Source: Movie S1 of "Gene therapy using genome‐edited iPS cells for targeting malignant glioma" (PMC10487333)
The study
The authors make neural stem cells from human induced pluripotent stem cells, some carrying a suicide gene (yCD-UPRT) that converts the prodrug 5-FC to 5-FU, and test them as carriers of gene therapy for glioma.

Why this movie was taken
To follow both cell types in cultured slices of transplanted mouse brain. By the caption, green is hG008 human glioma stem cells (ffLuc, Venus fused to luciferase) and red is the neural stem cells (hKO1). No drug is named in this caption. One image panel; one image every 20 min by the caption; clock at lower left; scale bar length not given.

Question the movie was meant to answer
Where are the green and red cells over time, and do their positions, shapes or numbers change?

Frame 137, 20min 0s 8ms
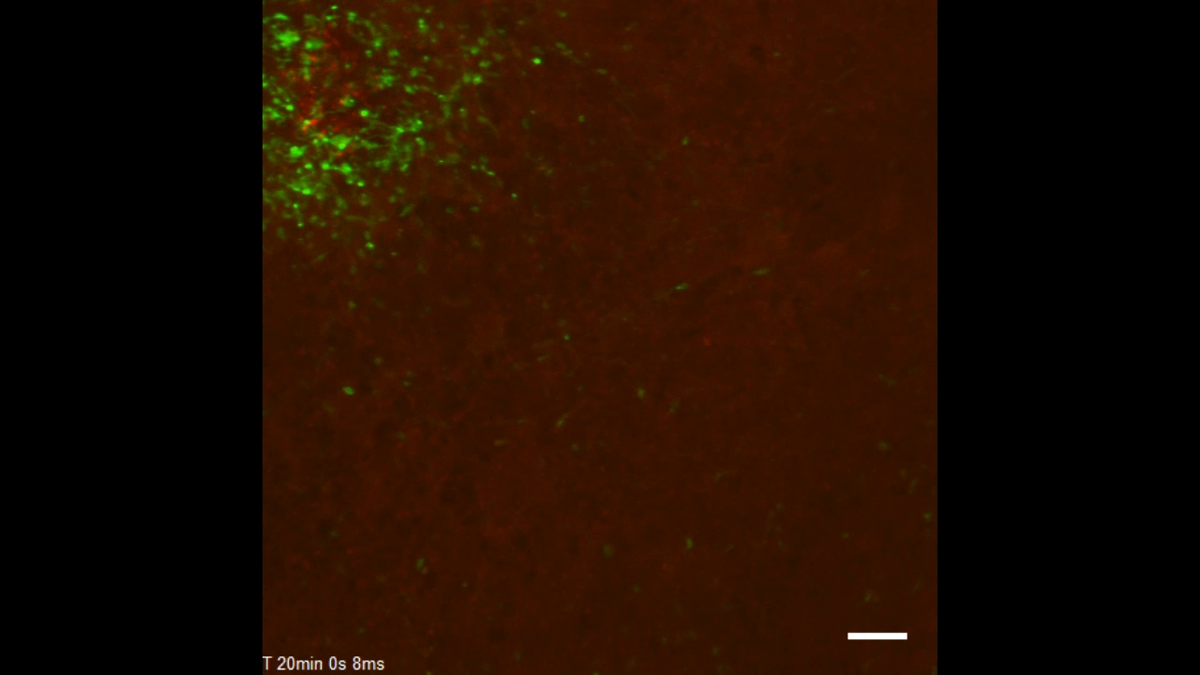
Two human cell populations share a living slice of mouse brain: hG008 glioma stem cells carrying ffLuc (Venus-luciferase) and iPS-derived neural stem cells carrying hKO1. Glioma stem-like cells invade as individuals, pushing a thin leading process between neurons and glia or along vessels and axon tracts, then pulling the cell body after it. Neural stem cells also migrate in brain and, in other work, home toward tumours along chemokine and growth-factor gradients such as CXCL12. The file's title calls these cells CD-NSCs and announces their migratory capacity toward hG008, so they should carry the enzyme that turns 5-FC into diffusible 5-FU. A companion recording shows a wider view of this same slice and labels it 5-FC-free, so the movie tests movement rather than killing.

At 20 min the glioma has a dense core, probably near the graft site, with a looser rim of rounded and elongated Venus-positive cells. Dimmer, often spindle-shaped Venus-positive cells lie far out in the parenchyma, so dispersal had probably begun before imaging; in an earlier study hG008 slices were cut 45 days after implantation [PMC6503361]. Clear hKO1 signal is patchy and fibrous, concentrated inside the core among the glioma cells, which places the neural stem cells or their processes within the tumour; whether they migrated there or were placed there cannot be told. The faint hKO1-channel haze across the slice is more likely tissue background than cells. A single frame cannot show who is moving.

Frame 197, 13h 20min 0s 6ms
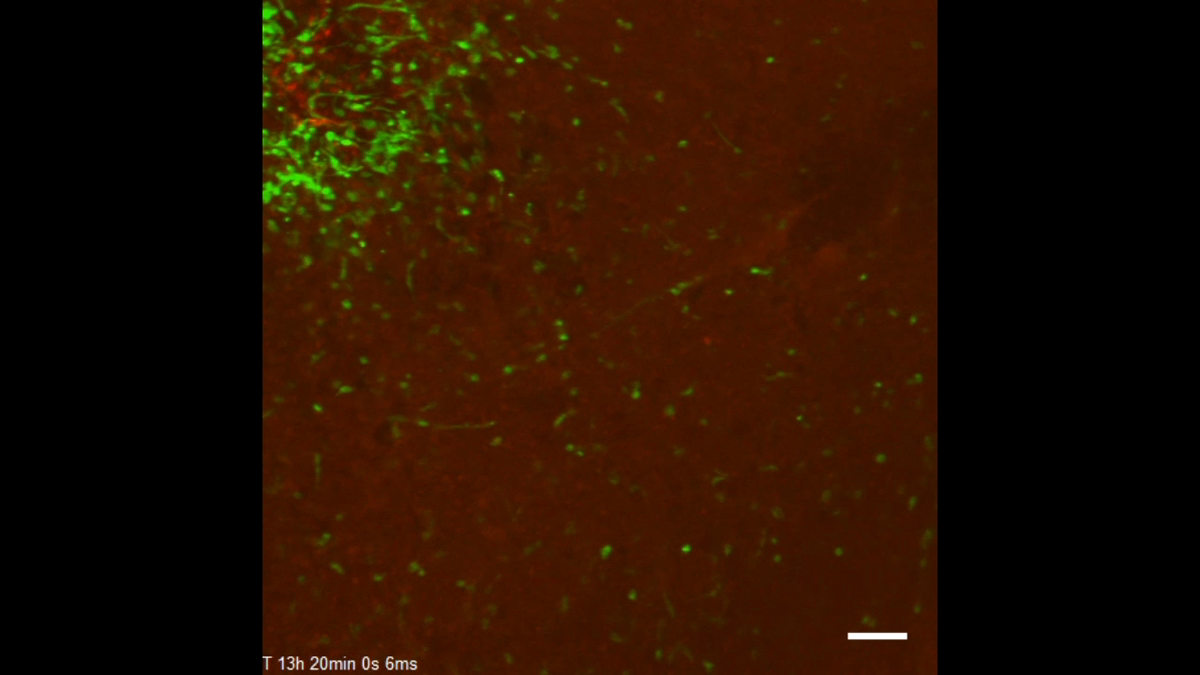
The glioma cells are revealed as already spread through this brain tissue, rather than advancing from the core as a wave. Venus-positive cells become visible near and far at about the same time, brightening gradually, and several distant cells stay almost in place for the full 13 h. That strengthens the idea of dispersal before imaging. Division is unlikely to explain so large a rise in so few hours; more likely the slice flattened and brought deeper cells into focus, or Venus signal recovered in culture. The tissue background also brightens slightly, favouring a partly optical cause.

Shape changes are more convincing. Core glioma cells form longer, curved strands, and thin Venus-positive processes emerge in the parenchyma, one long and nearly straight by about 7 h and then persistent. These probably follow vessels or fibres, though improved focus could also expose them. The clear hKO1 signal stays within the core, with fibrous strands among the glioma cells, so the neural stem cells show no clear outward migration toward the scattered tumour cells.

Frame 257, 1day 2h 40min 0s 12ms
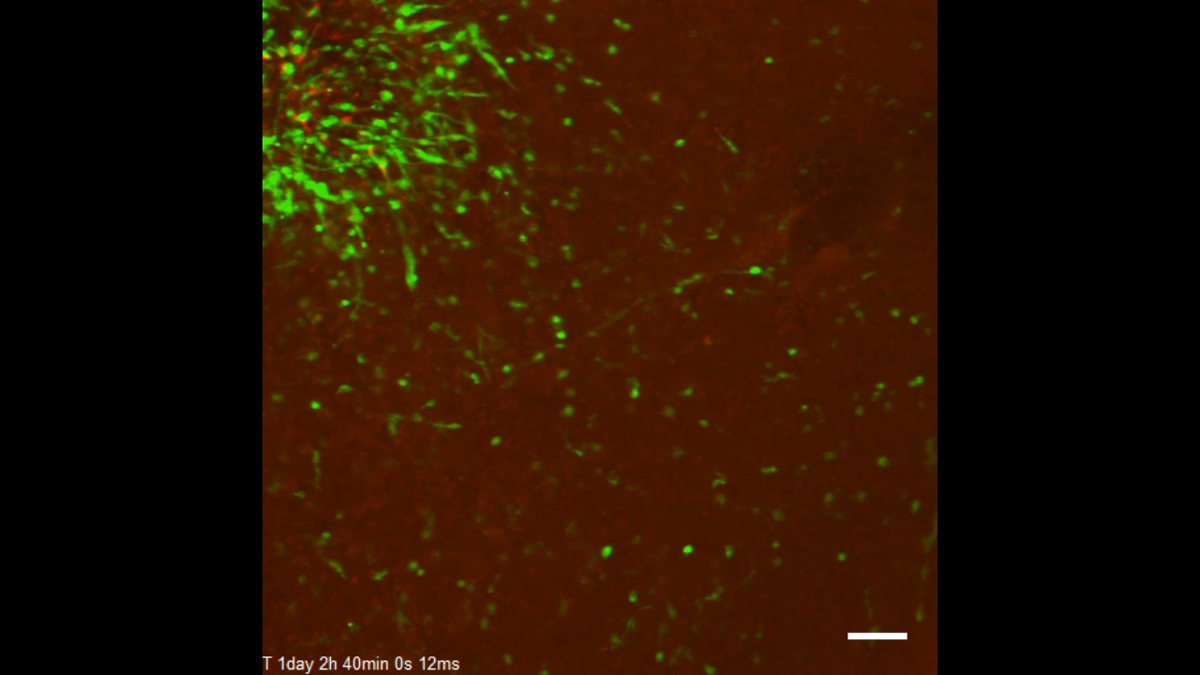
The glioma cells at the core margin are now reshaping for invasion. The tangled, curved strands give way to thicker spindles, many pointing outward with tapered tips, and the dense margin reaches slightly farther into the parenchyma. Such polarity fits actin and microtubules extending a leading process before myosin pulls the soma along, though the motors are not visible here. Just outside the core, one Venus-positive streak thickens and brightens from about 18 h, but its bulbous outer end hardly advances. It may be cell bodies gathering along a vessel or fibre, or a cell coming into focus.

Most distant cells still hold position. The long straight process gradually shortens at its far end, showing that processes can probably be withdrawn as well as extended.

Inside the core the neural stem cells are moving, not only changing texture. One hKO1-positive body slides outward among the glioma cells by about two-thirds of a scale bar between about 17 and 23 h, behind a thin leading process. It then rounds up into a bright ball, elongates and by about 1 day 0 h 30 min has become two separate bodies, probably a division, though two cells parting remains possible. One of the pair moves on outward with a tapered tip, still within the core. Elsewhere fibrous hKO1 signal becomes more compact and punctate. Its overlap with Venus probably reflects cells stacked in depth; contact or uptake of debris remains possible.

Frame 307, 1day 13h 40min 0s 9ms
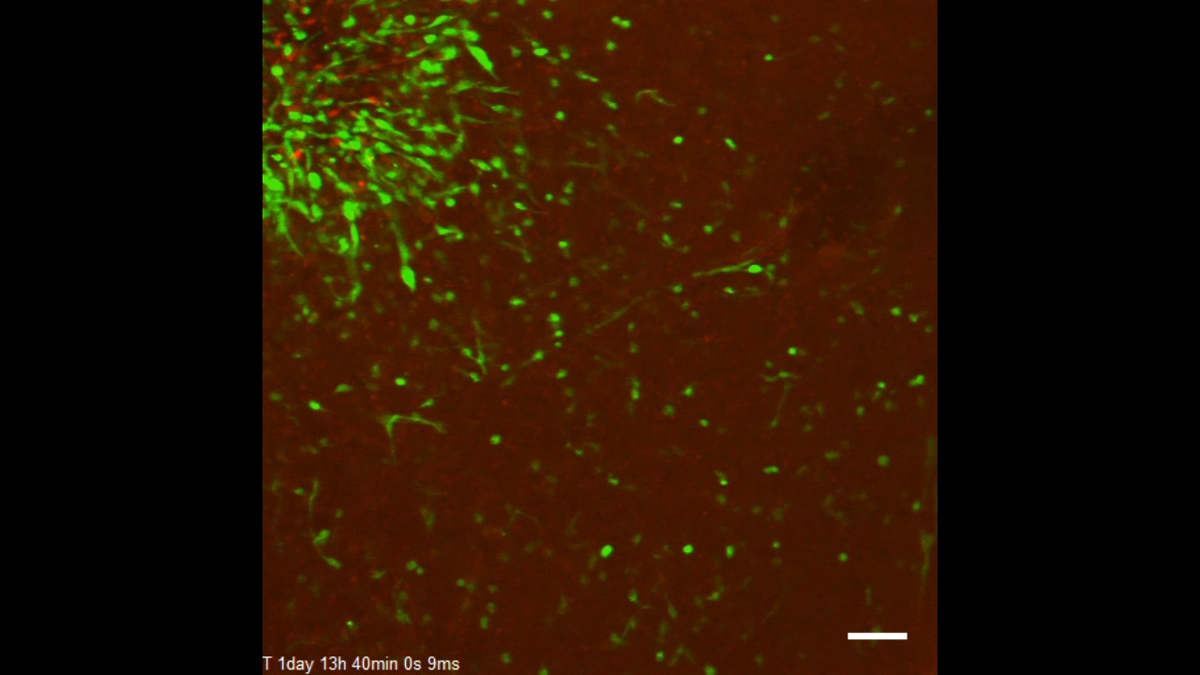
The glioma cells are extending and polarising more than they are travelling. At the core margin, the curved strands loosen into separate spindles with thin processes tapering outward, and the dense border spreads only slightly. Such cells are probably probing the tissue before committing their somata. One Venus-positive strand there rounds up at about 1 day 9 h and re-extends within an hour or so, possibly dividing.

The streak beside the core now looks like a single cell, which makes gathering cell bodies less likely. Its outer end swells into a teardrop-shaped soma by about 1 day 8-12 h, with a tail running back to the core, yet it stays in place. Glioma cells elsewhere move in bursts, so it may be pausing, though improved focus could also enlarge it. A neighbouring strand fills in with Venus along its length, perhaps along a shared vessel or fibre.

Far out, some glioma cells extend or sharpen forked processes without moving their somata, while many rounded cells remain still. The neural stem cells keep migrating inside the core: one hKO1-positive body slides outward behind a thin process by about half a scale bar between about 1 day 7 h and 13 h, and another appears near the margin from about 1 day 10 h, but none clearly leaves the core.

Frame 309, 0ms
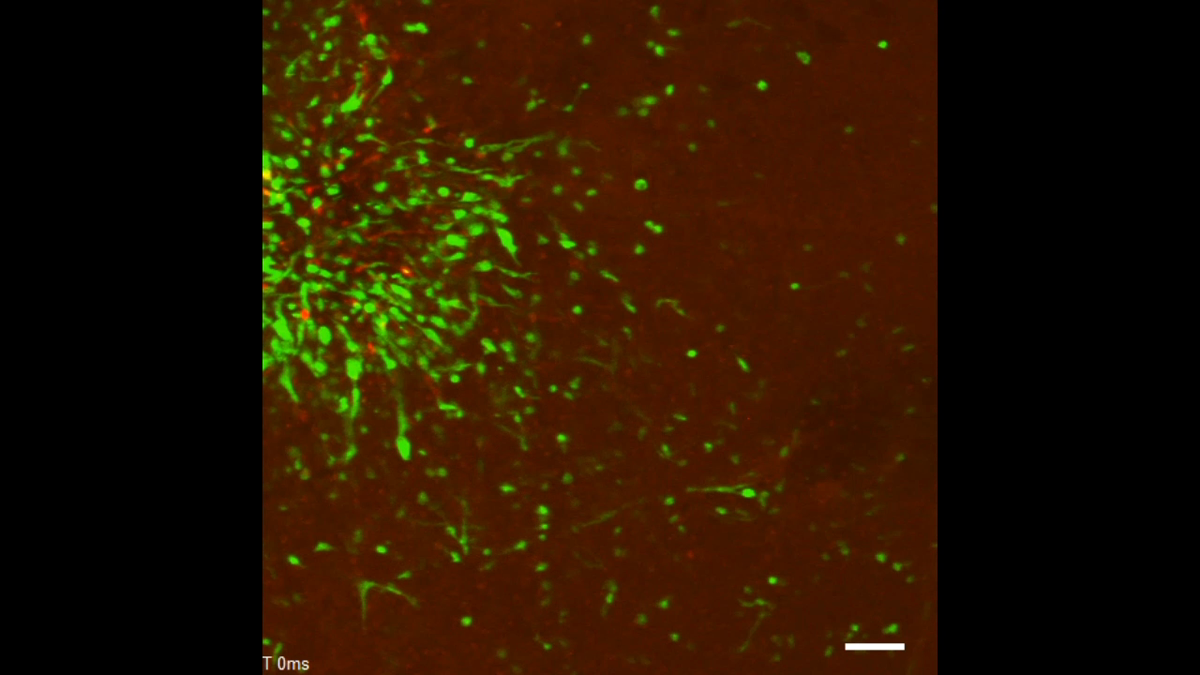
The glioma cells have largely held their places; what changed most is our view of them. The clock has restarted at 0 ms and the same slice is shifted and rotated by about 9 degrees, so a second recording begins after an unrecorded gap. The teardrop cell beside the core, the forked cells and the distant cell with a long process all reappear in almost the same relative arrangement and shape, with no clear net travel. They differ no more than they did over about two hours of either recording, so the gap was probably only a few hours long. That also supports paused cells with processes anchored in tissue.

The wider view of the core should not be read as growth. The earlier notes described only one flank of it. On the newly exposed flank, Venus-positive spindles and long thin processes also point outward, so cells polarise away from the core on more than one side, probably along fibres or vessels.

Several hKO1-positive bodies reappear near their former glioma neighbours. More hKO1 strands and spots are now in view, but the clear signal remains among the core glioma cells, with no convincing exit.

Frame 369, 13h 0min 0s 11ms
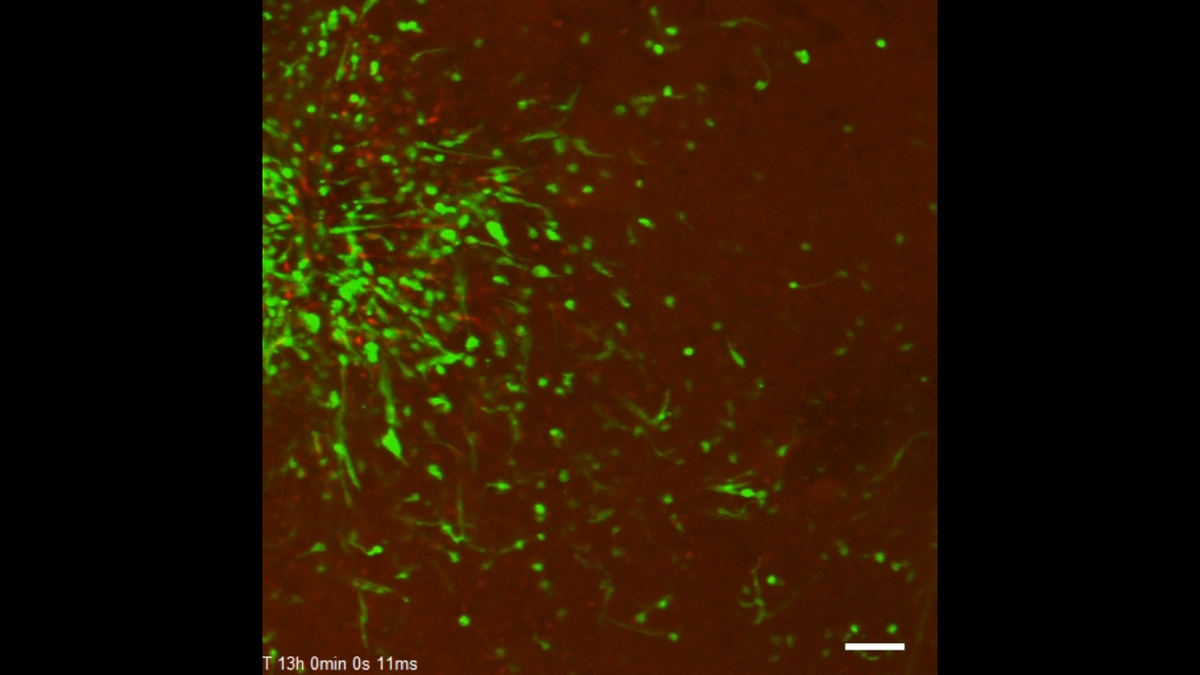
Some glioma cells at the core margin now travel, which earlier intervals showed only weakly. On the flank facing open parenchyma, a Venus-positive soma slides steadily outward along its own tapered process for nearly one scale-bar length. A long spindle near the teardrop cell goes farther, its whole length sliding outward by well over one bar, steadily through the 13 h, with an elongated hKO1-positive body beside it for much of the way. This fits the known glioma sequence in which the process leads and actomyosin then drives the nucleus and soma forward.

Neighbouring cells do not share this motion. The teardrop cell and a large core-edge cell shift slightly inward; cells around the core margin move inward by roughly a sixth of a bar on average while distant cells hardly move, so the tissue is probably compacting around the core. The teardrop cell nevertheless sharpens its outer tip, perhaps preparing to move.

Farther out, somata mostly stay put while some processes lengthen and others shorten, but one distant cell sends out a process and then slides its soma along it by about half a bar between about 5 and 11 h.

Within the core, an hKO1-positive strand aligns radially among glioma cells, especially by 6-11 h. From about 9 h one hKO1-positive body moves outward through the core margin and stretches into a spindle by 13 h, so neural stem cells use the same kind of process-led movement. Widespread exit is not yet apparent.

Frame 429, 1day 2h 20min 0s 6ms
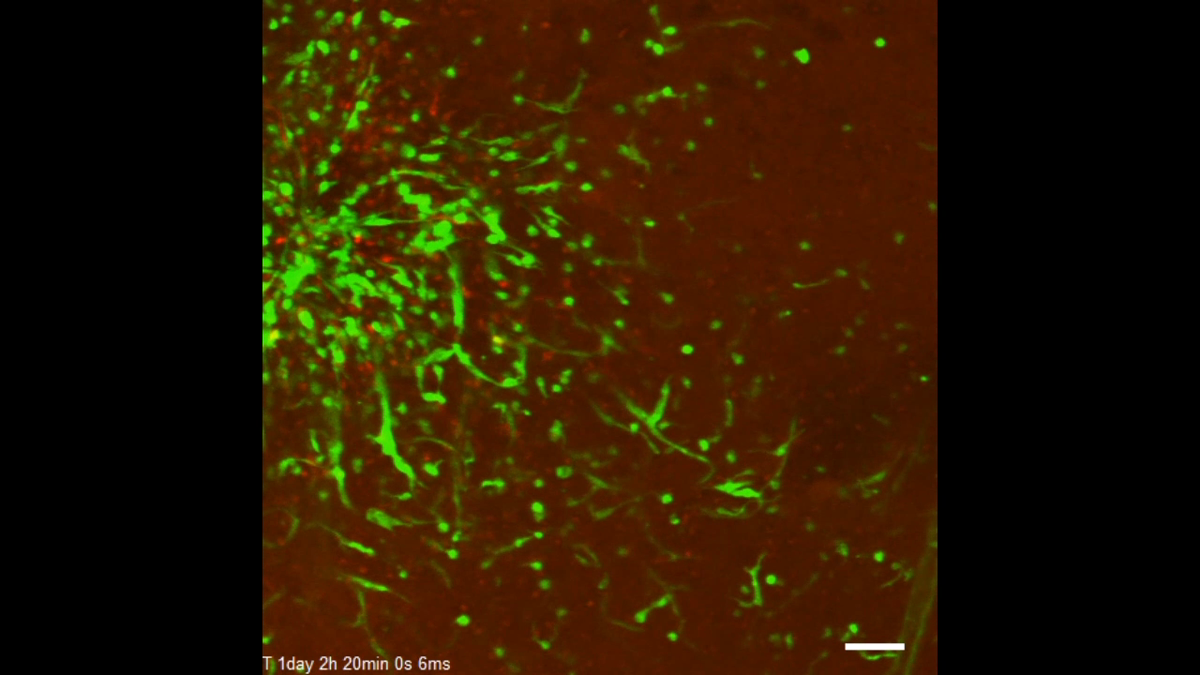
The glioma cells are reorganising along shared tracks, most likely blood vessels. Near the core margin, a faint straight strand brightens and ends in a rounded Venus-positive body by about 17 h. Neighbouring cells form a bent, looped strand by about 19-20 h, which sends a long curved arm outward and by now nearly meets the straight one. Loops and junctions suit cells coating a vascular network, and hG008 cells have been found around large vessels in mouse brain [PMC6503361], though no vessel marker proves it here and improved focus may contribute.

The teardrop cell did move: its outer tip extends by about 15 h and its bulge then stretches along the track, with a net tip advance of roughly half a scale bar. The streak's fuller, longer form reopens the possibility of several cells. Farther out, a forked structure thickens and lengthens, while many rounded cells stay still.

Neural stem cells are now appearing outside the dense core. The hKO1-positive body that crossed the margin moves about another half bar outward, mainly before 19 h, which makes it a neural stem cell soma traced out of the dense margin. It then compacts and gains Venus overlap by about 24 h; stacking, debris uptake or a dying cell could explain that. In the parenchyma beyond, compact hKO1 spots more than double over these 13 h. Some may be cells coming into focus, so the rise alone does not prove migration.

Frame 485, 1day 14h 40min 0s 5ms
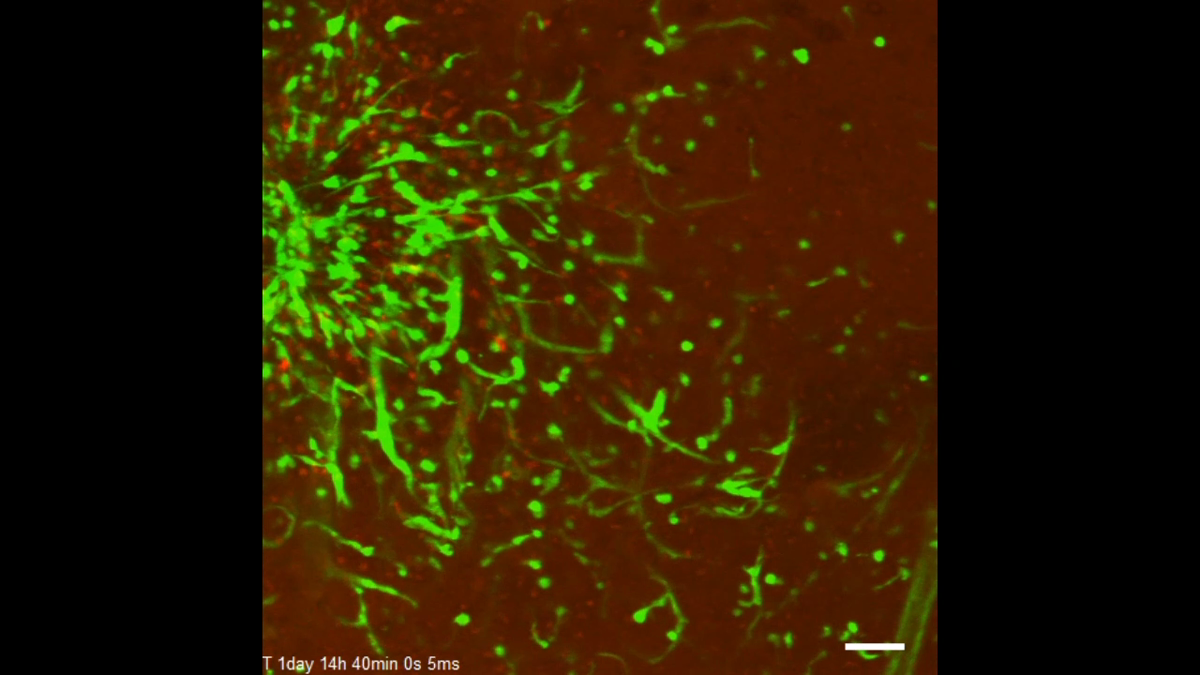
The glioma cells are sharing tracks rather than building a fixed network. At the core margin, the straight strand thickens and its bulk slides outward into one branch of the looped junction, while the other arm rounds up at its inner end by about 1 day 8 h and detaches by 13 h. Separate cells meeting at a fork would behave this way. Nearby, a broad, faint tube emerges and glioma cells cluster at its outer end by 13 h, which favours vessels as tracks, though better focus could help.

Inside the core, the overarching curved strand gives way to straighter, outward-pointing spindles, so polarity is spreading. The teardrop cell's tip has stalled, and many distant rounded cells stay still.

The hKO1-positive body at the margin loses its Venus overlap by about 8 h and brightens, which makes stacking likelier than the uptake or death I raised earlier. It holds position, but other hKO1-positive cells roam. Well outside the core, among scattered glioma cells, one elongated hKO1-positive body travels more than a scale bar in about 4 h from 1 day 7 h, turning as it goes and passing close to rounded glioma cells. It is probably a migrating neural stem cell, though a host phagocyte carrying hKO1 debris could move the same way. Its path does not lead straight to any glioma cell.

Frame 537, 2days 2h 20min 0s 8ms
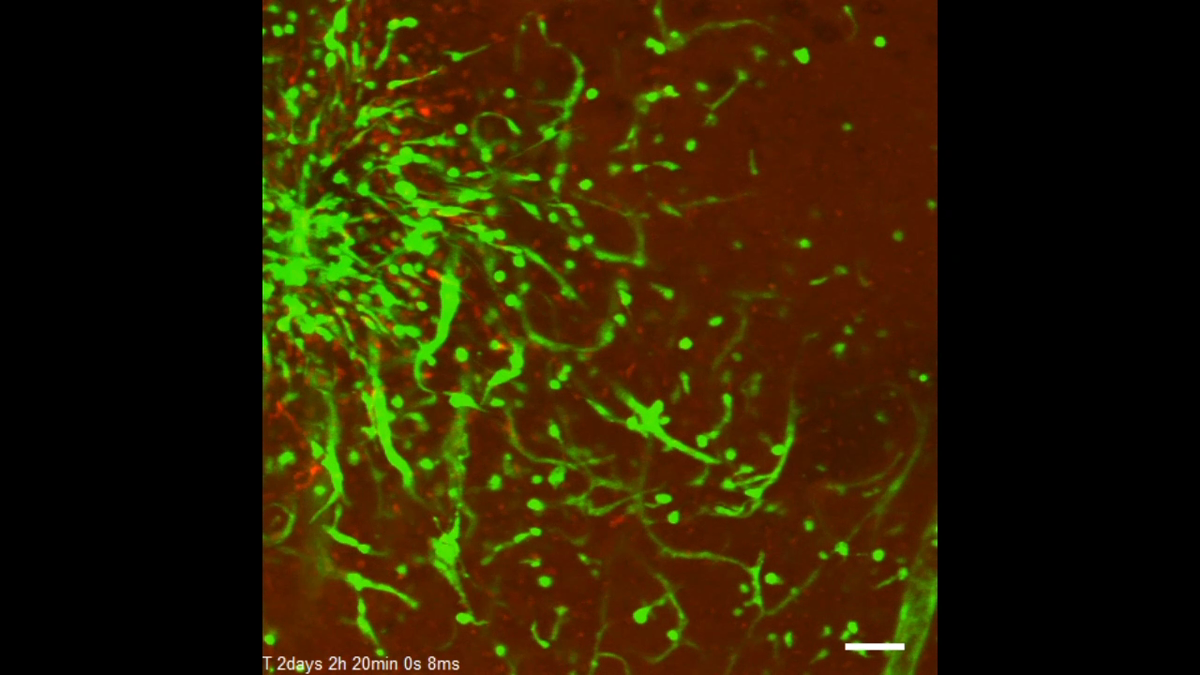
The glioma cells are consolidating along shared tracks. The loose group at the outer end of the broad tube gathers into a compact, many-branched mass by about 1 day 20 h, then sends a tapered process farther outward while the tube's length fills with Venus. Farther out, faint strands lengthen and become almost continuous from junction to junction, and a wide tube at the far edge brightens. This branching layout again favours vessels, though a focus shift could reveal several strands together.

At the core margin, a spindle cell advances its tapered tip into the parenchyma. A thick streak grows a thin, curved outer process while its bulk stays behind, consistent with probing before somal movement. The glioma cells also divide: one spindle outside the core margin rounds up at about 2 days 0 h 20 min, becomes two-lobed in the next hour and opens into two cells, one heading back toward the core. In hG008 slices elsewhere, migration stopped at division and the daughters left in opposite directions [PMC6503361].

Branched hKO1-positive strands extend beside glioma cells just outside the dense core from about 18-20 h. They join bright hKO1-positive bodies, one of them beside a glioma streak, so neural stem cells are probably extending processes there. Other compact hKO1 spots lie scattered farther out, and from about 2 days 0 h an hKO1-positive body moves among distant glioma tracks. Neural stem cell signal is thus no longer confined to the core, although deeper cells entering focus may add to it.

